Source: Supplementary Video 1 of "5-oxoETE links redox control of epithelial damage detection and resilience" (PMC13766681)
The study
The authors cut the tail fin tips of living, anaesthetised zebrafish larvae (2.5 to 3 days old), film the white blood cells, and test the role of dhrs7, a gene encoding a short-chain dehydrogenase-reductase, in the wound response.

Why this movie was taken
It compares a wild-type larva (left, dhrs7 wt/wt) with a homozygous dhrs7 mutant (right). The label reads mk218, an allele name not found in the text, which describes mk224 and mk225; which of these it is remains unsure. Red: neutrophils (lyz:pm2-mKate2). Grey: transmitted light. Spinning disc microscope, 10x objective. Fins were cut in isotonic medium, which holds back the wound response; by the methods, after about 5 min of imaging the bath is exchanged (here most likely for hypotonic medium, which triggers the response) and filming continues for 1 h. The printed clock runs from 00:00 to 01:05, read as hours:minutes, about 1 min per frame. Scale bar length not stated.

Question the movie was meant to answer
How do neutrophils behave after tail fin wounding in wild-type and dhrs7 mutant larvae, and does their behaviour differ?

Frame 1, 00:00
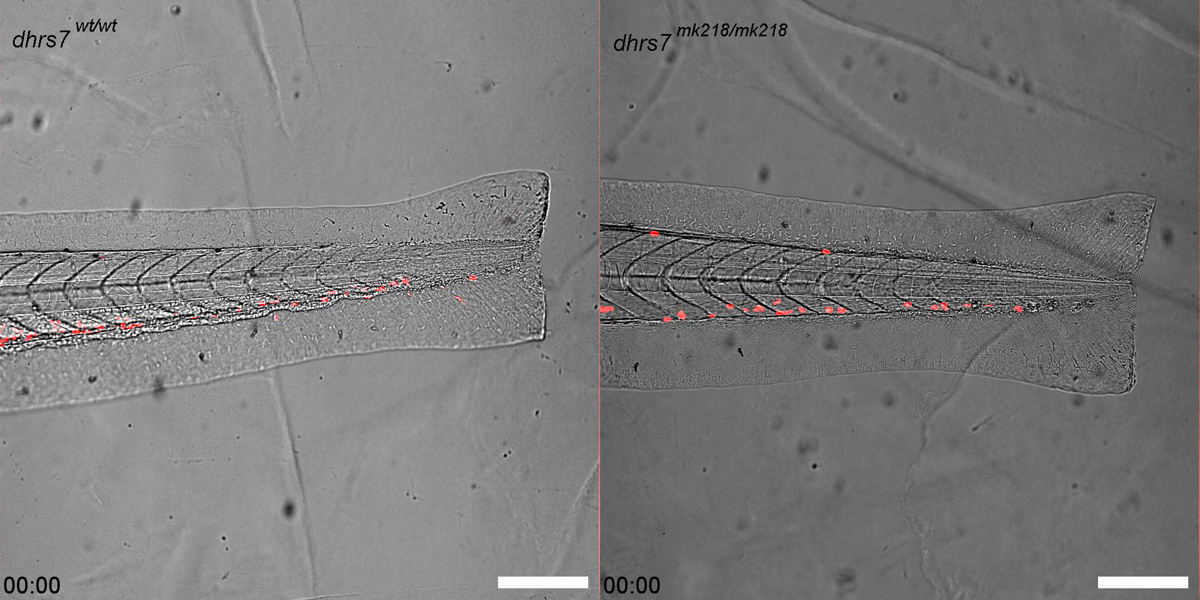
Zebrafish larval neutrophils live largely in the caudal haematopoietic tissue, a blood-forming niche around the vein below the notochord and muscle. When the fin is cut, they can leave it and crawl through tissue to the wound. The fin fold is a thin double sheet of epidermis that normally separates salty interstitial fluid from dilute fresh water. In earlier zebrafish work, fresh water entering through a breach swelled cells and their nuclei, activating the phospholipase cPLA2; the released arachidonic acid was converted into attractants such as 5-oxo-ETE, while wound hydrogen peroxide provided another cue. Isotonic sodium chloride medium withholds the osmotic cue and suppresses rapid recruitment (PMC12916771). Because dhrs7 encodes a dehydrogenase-reductase, it might make or remove such a lipid signal, but that is a guess; its loss could equally affect neutrophils themselves.

Both larvae now appear to be at baseline: their fins end in fresh, straight cuts, yet no mKate2-labelled neutrophils line either wound. Most lie along the ventral tail. In wild type, two cells already sit closer to the cut, one at the ventral edge of the trunk and one in the ventral fin fold, with a dimmer profile just behind them; in the mutant, two cells lie along the dorsal edge of the muscle. The mutant therefore has neutrophils in the usual niche, but in the hind tail nearest the cut the wild type shows roughly twice as many. A later difference could partly reflect this unequal starting pool. One frame cannot show whether they are moving.

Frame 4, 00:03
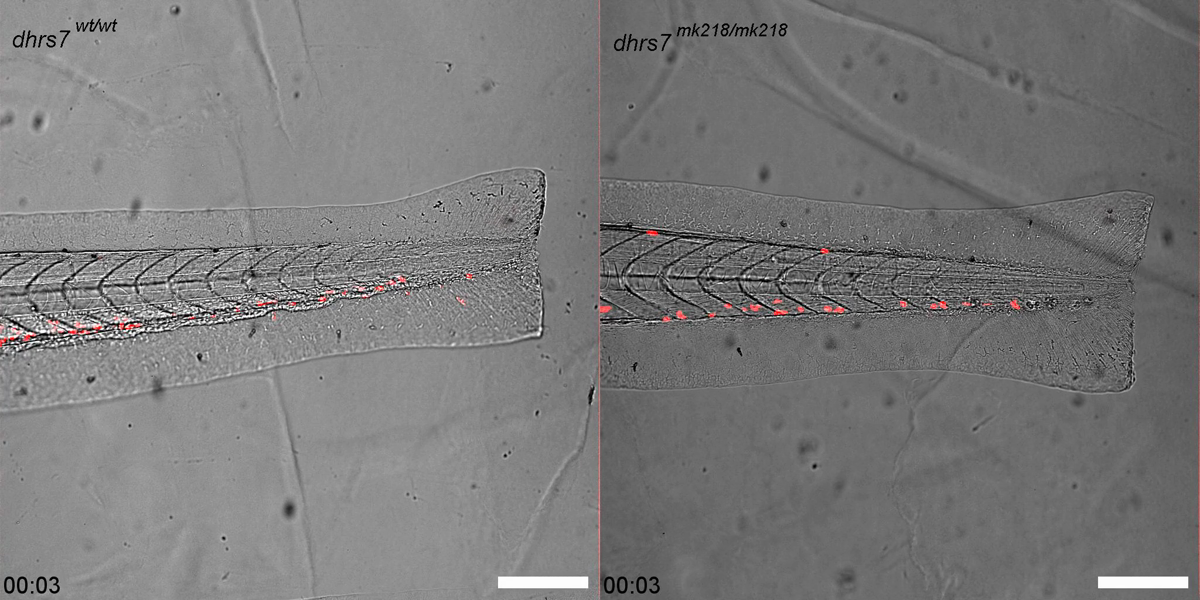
Neutrophils in both larvae are still at rest as a population, as expected while isotonic medium keeps the osmotic wound cue weak. Over these 3 minutes, the mKate2-labelled cells in the ventral tail largely keep their places, the two dorsal cells in the mutant stay put, and none reaches either cut. After laser wounds in zebrafish haematopoietic tissue, neutrophils began directed migration within about 5 minutes (PMC7372224), so a strong response might already have begun to show. The cut alone, with whatever hydrogen peroxide it releases, has therefore not mobilised them visibly.

The elongated wild-type neutrophil in the ventral fin fold becomes clearer but hardly advances; it may be changing shape or simply coming into better focus. Both genotypes are similarly quiet, so this baseline gives no sign of a dhrs7 effect yet.

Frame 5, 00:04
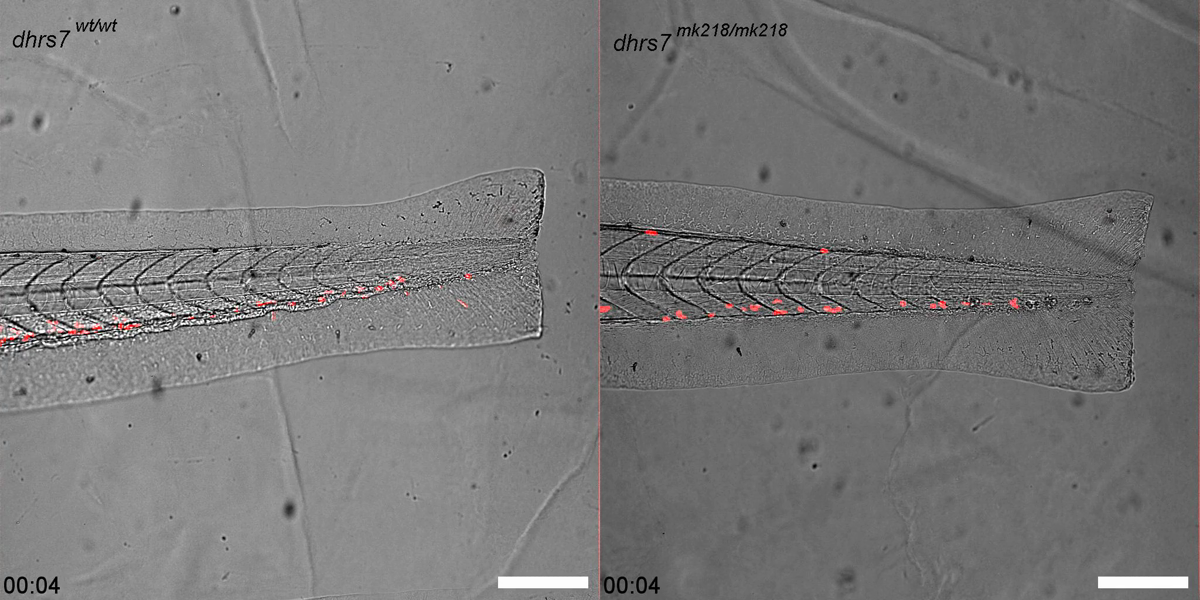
Neutrophils in both larvae remain at rest over this further minute, which fits the osmotic wound cue still being held back by isotonic medium. The wild-type cells stay in their places along the ventral haematopoietic tissue, including the one nearest the cut. The elongated cell in the ventral fin fold looks slimmer, but its displacement is too small to count as directed crawling; it is probably adjusting its shape in place, or shifting slightly in focus. In the mutant, the two dorsal cells and the ventral row also hold position.

Neither cut edge has visibly contracted or swollen, so nothing here suggests that hypotonic fluid has reached the tissue yet. This minute extends the quiet baseline just before the expected bath exchange, still without a visible difference between genotypes. Any effect of dhrs7 on recruitment can only be judged once the cells are challenged.

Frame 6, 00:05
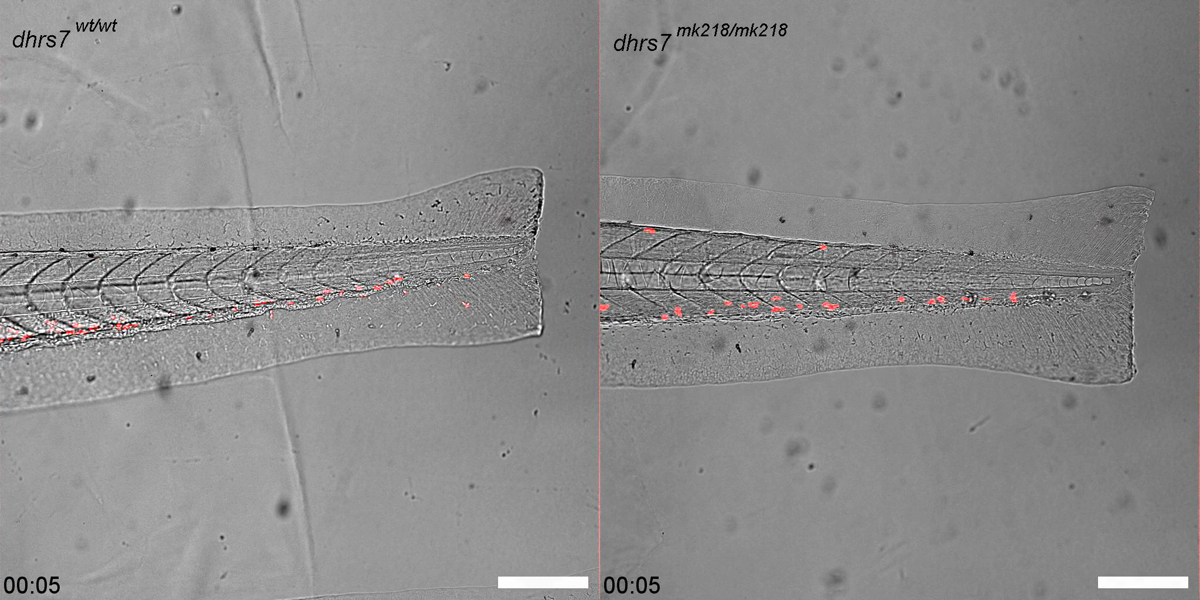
Neutrophils in both larvae have not yet begun a directed response, although the bath exchange probably falls in or next to this interval. The focal plane shifts in both fish, bringing the notochord interior into view, and the mutant's surroundings change abruptly. That fits handling of the dish, but does not show that dilute medium has reached wounded cells.

The wild-type neutrophil in the ventral fin fold does change: it shortens from a slim rod into a compact cell with small projections, almost without advancing. It may be retracting its long axis and extending new protrusions, as a crawling neutrophil does when it repolarises, though refocusing could contribute. Its neighbour nearest the cut stays put, as do the ventral rows in both larvae and the mutant's two dorsal cells. Neither wound edge clearly contracts or swells. If hypotonic fluid has just arrived, the lipid signal would still need time to form and spread, so the genotypes cannot yet be separated.

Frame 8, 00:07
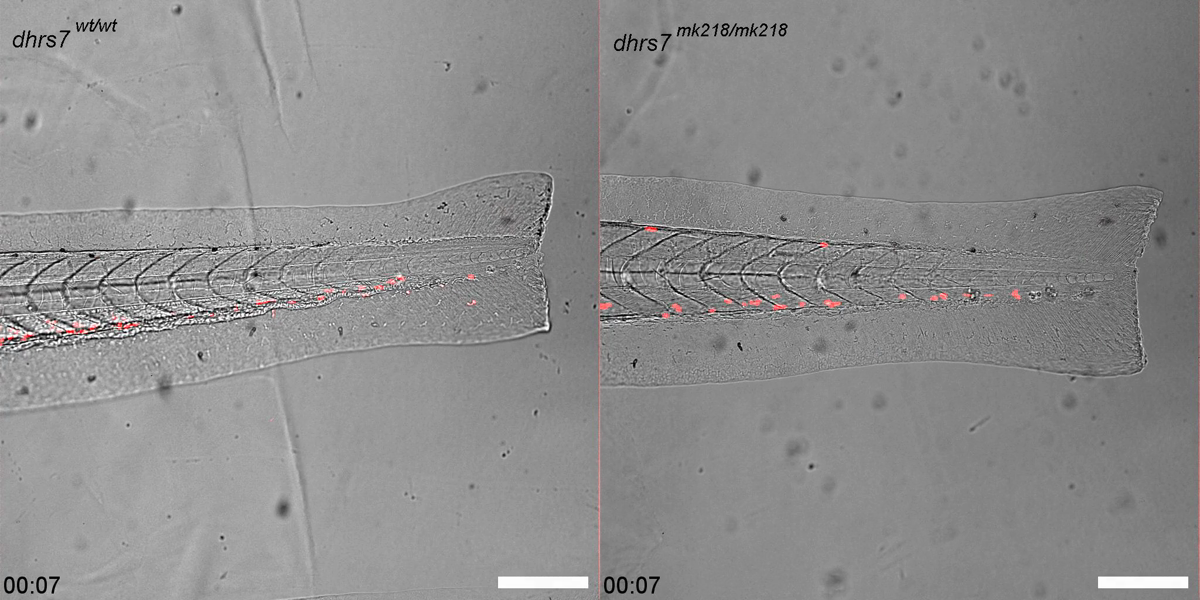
Both cut fins are now lengthening, the first visible tissue response since the probable bath exchange. The wound margin moves outward step by step over the two minutes in wild type and mutant alike, while the muscle segments hardly move. The fin corners also draw toward each other, so each cut edge becomes about a twentieth shorter as the fin extends. Uniform swelling would widen the edge, so swelling alone does not explain this shape change. In earlier zebrafish work, hypotonic medium swelled basal epidermal cells by about half, and wounded fin tissue migrated toward and contracted around the wound (PMC7721437); the same mixture could act here. Fin flattening, curling or tilting after the exchange could look similar, and individual epidermal cells are not resolved.

Neutrophils have not joined in. The two wild-type cells near the wound shift slightly tailward, but about as much as tissue at that level should be carried; both ventral rows and the mutant's dorsal cells hold their places. Loss of dhrs7 therefore does not visibly prevent this early change in the fin. Any effect on recruitment would probably lie downstream, in attractant production or neutrophil response.

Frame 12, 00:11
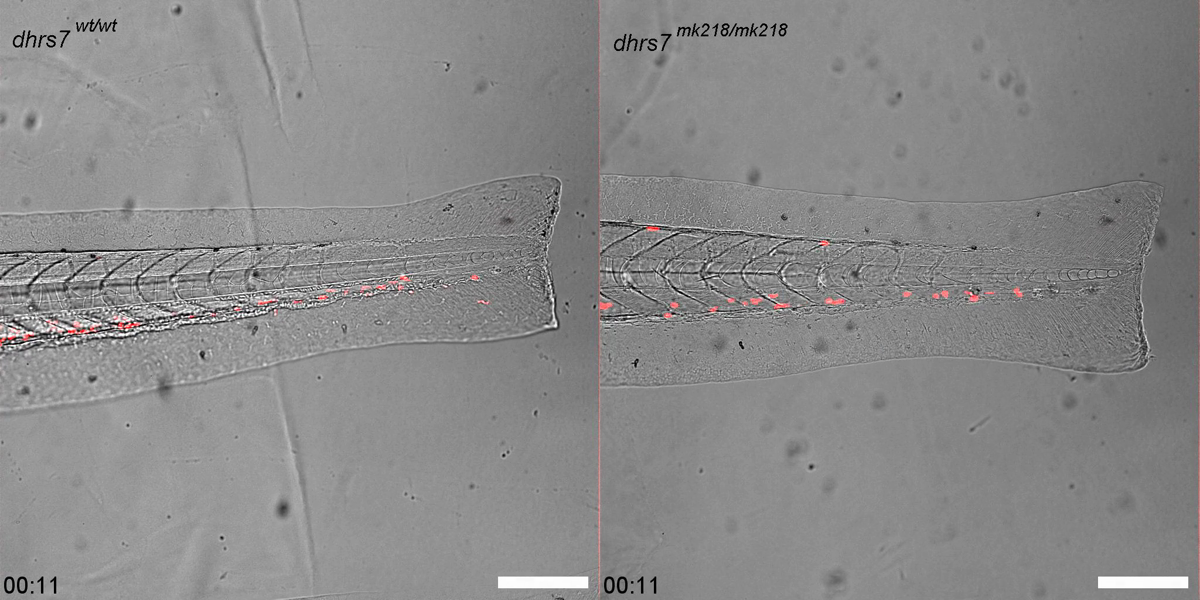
The wild-type fin is still extending, more slowly than before, and one neutrophil may be starting to respond. The wound margin creeps further outward over these four minutes, carrying the neutrophil nearest the cut with it. The cell in the ventral fin fold keeps pace with the tissue until the last minute, then lengthens and shifts tailward somewhat farther than its neighbour. That fits a neutrophil polarising and beginning to crawl, perhaps as attractant made after osmotic swelling reaches it, but one step is not yet chemotaxis.

Both cut edges have gathered. By 00:09 to 00:11 the distance between the fin corners has shrunk by about a tenth in wild type and about a twentieth in the mutant, whose fin then stops lengthening and shows folds fanning in from the ventral corner. Epidermal migration toward the wound and actomyosin contraction, both described in wounded epidermis elsewhere, could gather tissue this way, though curling of the fin could contribute. The darker mutant edge itself comes with a focus shift that exposes the notochord cells. The mutant's ventral and dorsal neutrophils stay put, as do those in the wild-type niche. Recruitment from the niche has therefore not visibly begun in either fish, and a single wild-type cell, already outside it, cannot establish a dhrs7 effect.

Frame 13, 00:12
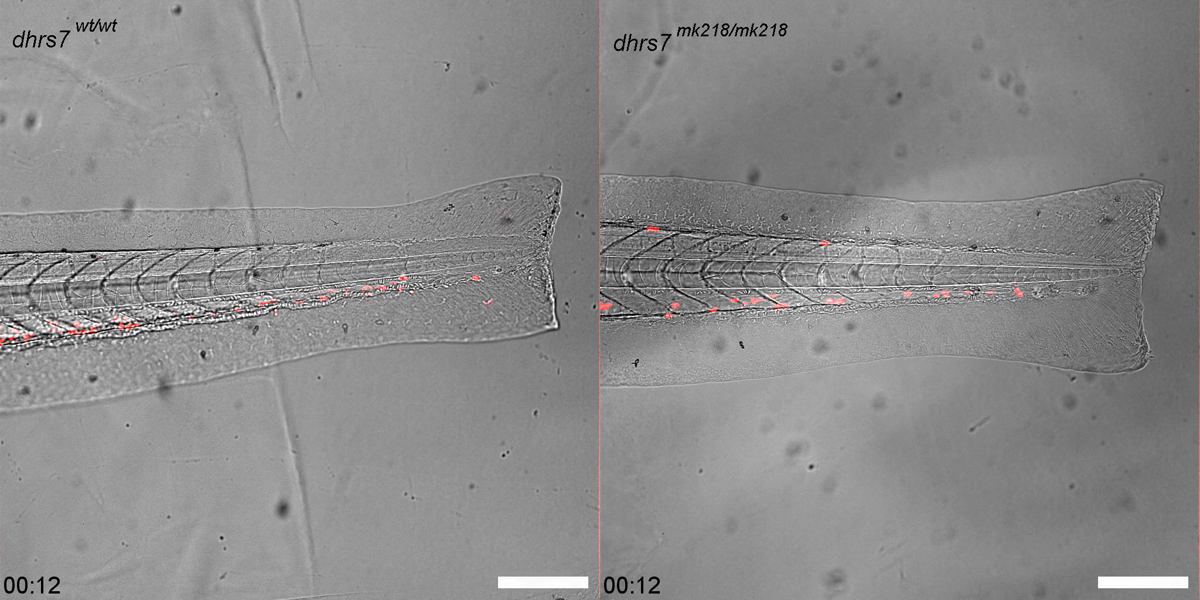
The neutrophils in the haematopoietic niche of both larvae have still not mobilised, about 7 minutes after the probable bath exchange. In wild type, the cell in the ventral fin fold becomes slimmer and more oblique and shifts slightly tailward, while its neighbour stays put and the wound margin hardly moves. This small step weakly supports the idea that the cell is polarising and starting to crawl by itself and is not being carried by stretching tissue, but it does not establish attraction to the wound.

In the mutant, the ventral and dorsal neutrophils all hold position, and the fin gains no clear length. Its cut edge looks lighter as the focus changes, but the folds at the ventral corner remain and the corners stay drawn together, relaxing only slightly. The darkness of the edge was therefore optical, while the gathering of the tissue is real. Uneven shading now crosses the mutant's field, perhaps from fluid or handling above the dish, so I cannot be sure both fish share the same stimulus timing. A dhrs7 effect on recruitment remains untested.

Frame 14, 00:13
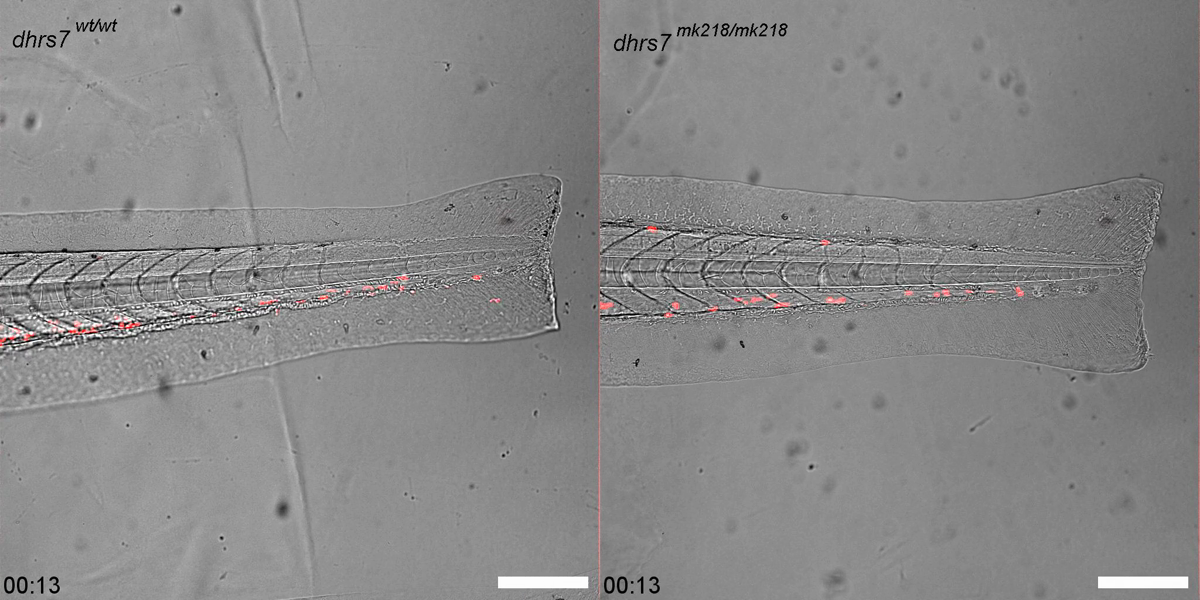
One wild-type neutrophil now appears to be crawling on its own while the rest of the population stays quiet. The cell in the ventral fin fold takes another small step toward the wound and turns from oblique to more lengthwise, while the nearby neutrophil and the wound margin stay in place, so stretching tissue is unlikely to be carrying it. Successive steps in the same direction strengthen the case for a polarised cell, probably pushing an actin-rich front forward. Whether it is following a lipid attractant or wandering is still open, because it was already outside the niche and is only one cell.

The mutant's ventral and dorsal neutrophils keep their positions, and its fin does not lengthen further. The uneven shading has cleared, so that disturbance was brief and left no visible tissue response. Neither niche has released cells toward the cut, and the lone mover does not show a dhrs7 effect.

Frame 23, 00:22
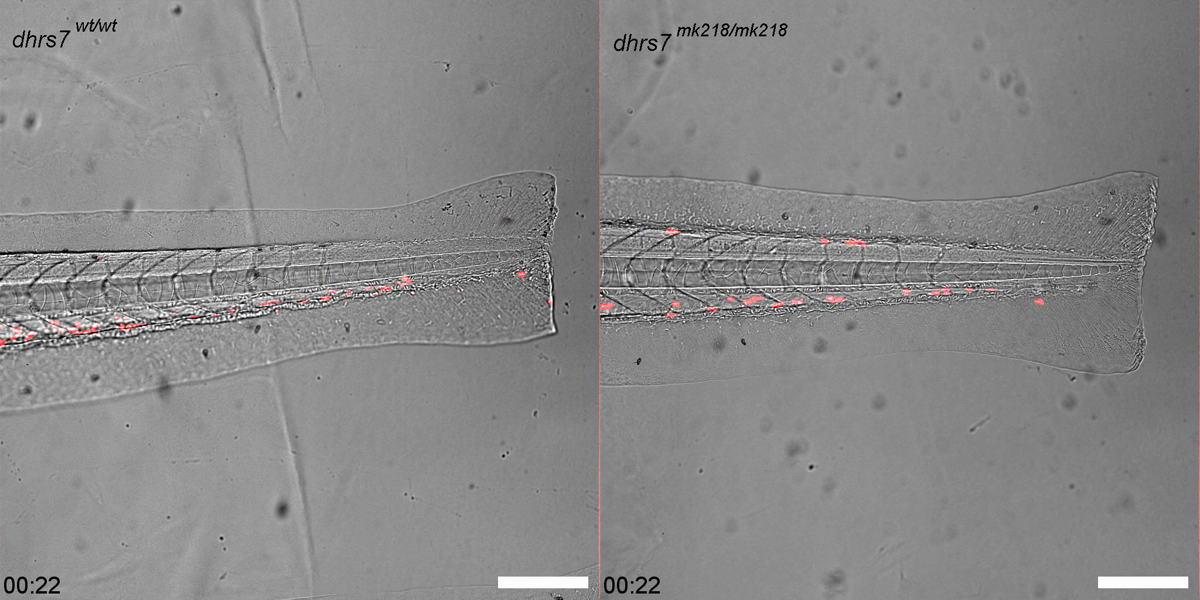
Directed recruitment has now begun in wild type. The ventral fin-fold neutrophil crawls steadily to the cut, reaches it about 15 minutes after the probable bath exchange, then slows and stays as a narrow profile along the margin. Its neighbour sets off after about 00:16 with lengthening steps and by 00:22 has covered more than half of its gap; it is still crawling, about three cell lengths from the wound. A dimmer neutrophil behind it, at the ventral edge of the trunk, may also be starting to shift tailward in the last minutes. Because both fins shorten slightly meanwhile and their gathered cut edges begin to widen again, tissue stretching cannot carry these cells. Cells converging on the cut make wandering less likely and favour an attractant gradient, although the molecule is unseen.

The mutant's neutrophils are motile too. From about 00:16 the hindmost ventral cell leaves the end of its row for the fin fold and advances roughly half as far as the wild-type cells. One dorsal cell shifts tailward, and another elongated cell appears at the dorsal muscle edge, its origin unclear. Loss of dhrs7 therefore does not abolish crawling. None has reached the cut, but the leading mutant cell started farther away, so weaker attraction is not established.

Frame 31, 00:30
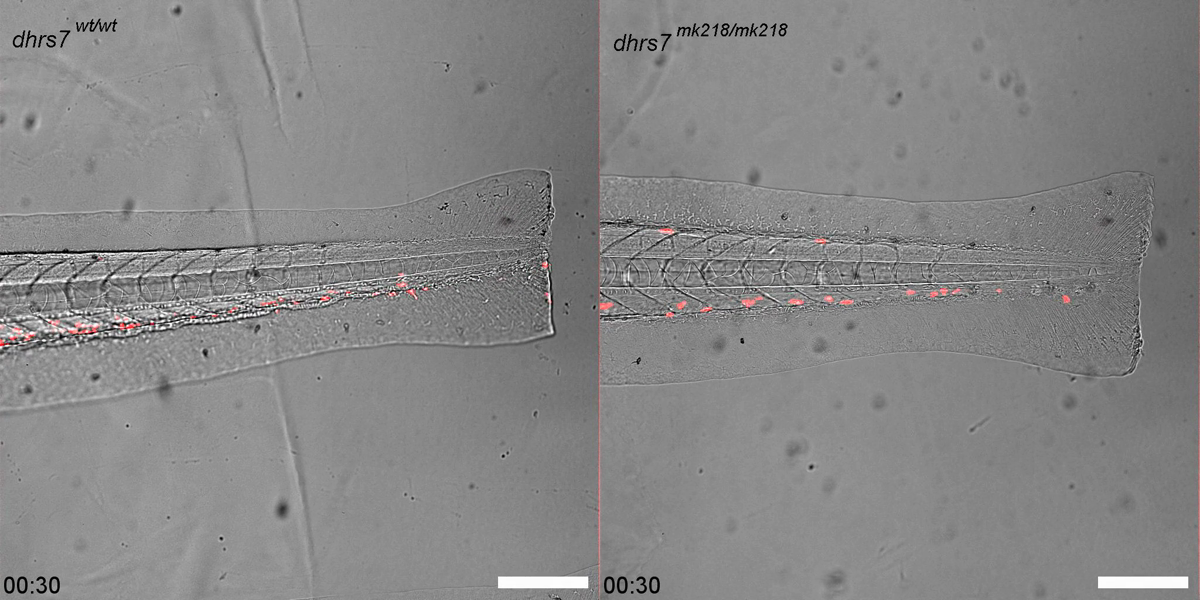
The wild-type wound now holds two neutrophils, while the leading mutant cell is still crossing the fin. The second wild-type cell covers its last stretch by about 00:25 to 00:26, then stays at the margin beside the first. Stopping and staying at the cut is what a neutrophil would do at the source of an attractant. A third, dimmer neutrophil crawls along the ventral edge of the trunk and closes nearly half of its own gap to the wound, so recruitment is already reaching beyond the first two. At the hind end of the wild-type niche, clustered cells become branched and reach ventrally from about 00:27, perhaps a first step in leaving it.

The mutant leader advances steadily at a little over half the speed of the second wild-type cell's final approach, although both margins draw back slightly. Weaker guidance, reduced motility or its greater distance from the wound could explain this. Other mutant ventral cells mostly rearrange within their row. The elongated dorsal cell was gone within a minute, so it was probably passing through a vessel or the focal plane, not joining the response.

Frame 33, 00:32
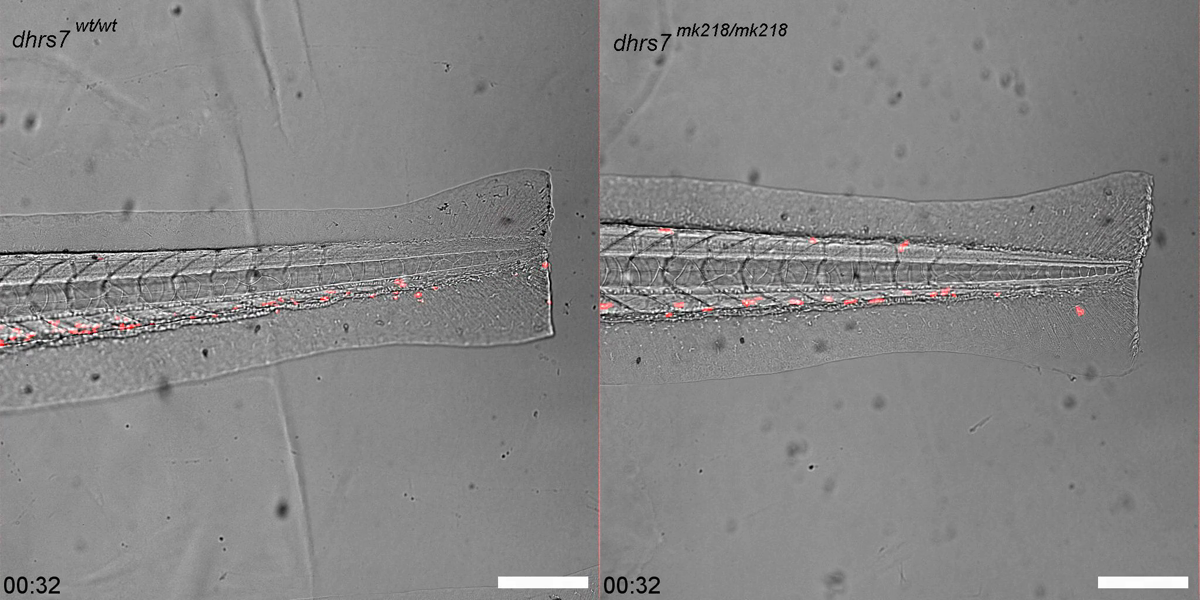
The wild-type niche now appears to be releasing neutrophils. The branched cluster at its hind end begins to split between 00:31 and 00:32, with two small mKate2 profiles lying separately, tailward of the remaining cell. These could be newly departing cells, or long protrusions whose connecting parts are out of focus, so the next minutes must show whether they advance. Well ahead of them, the dim neutrophil on the ventral trunk keeps closing on the cut, and the two neutrophils already at the wound stay there, so recruitment is widening beyond the first responders.

In the mutant, the leading neutrophil keeps crossing the ventral fin fold, turning more ventrally while still closing on the cut, and its steps lengthen. Tissue landmarks nearer the trunk stay in place, so the cell is probably crawling, and dhrs7 loss leaves it able to do so. A third dorsal cell and an extra cell in the ventral row appear just as the mutant's focal plane changes; they may simply have entered focus, so I do not count them as recruited. No mutant cell has reached the wound.

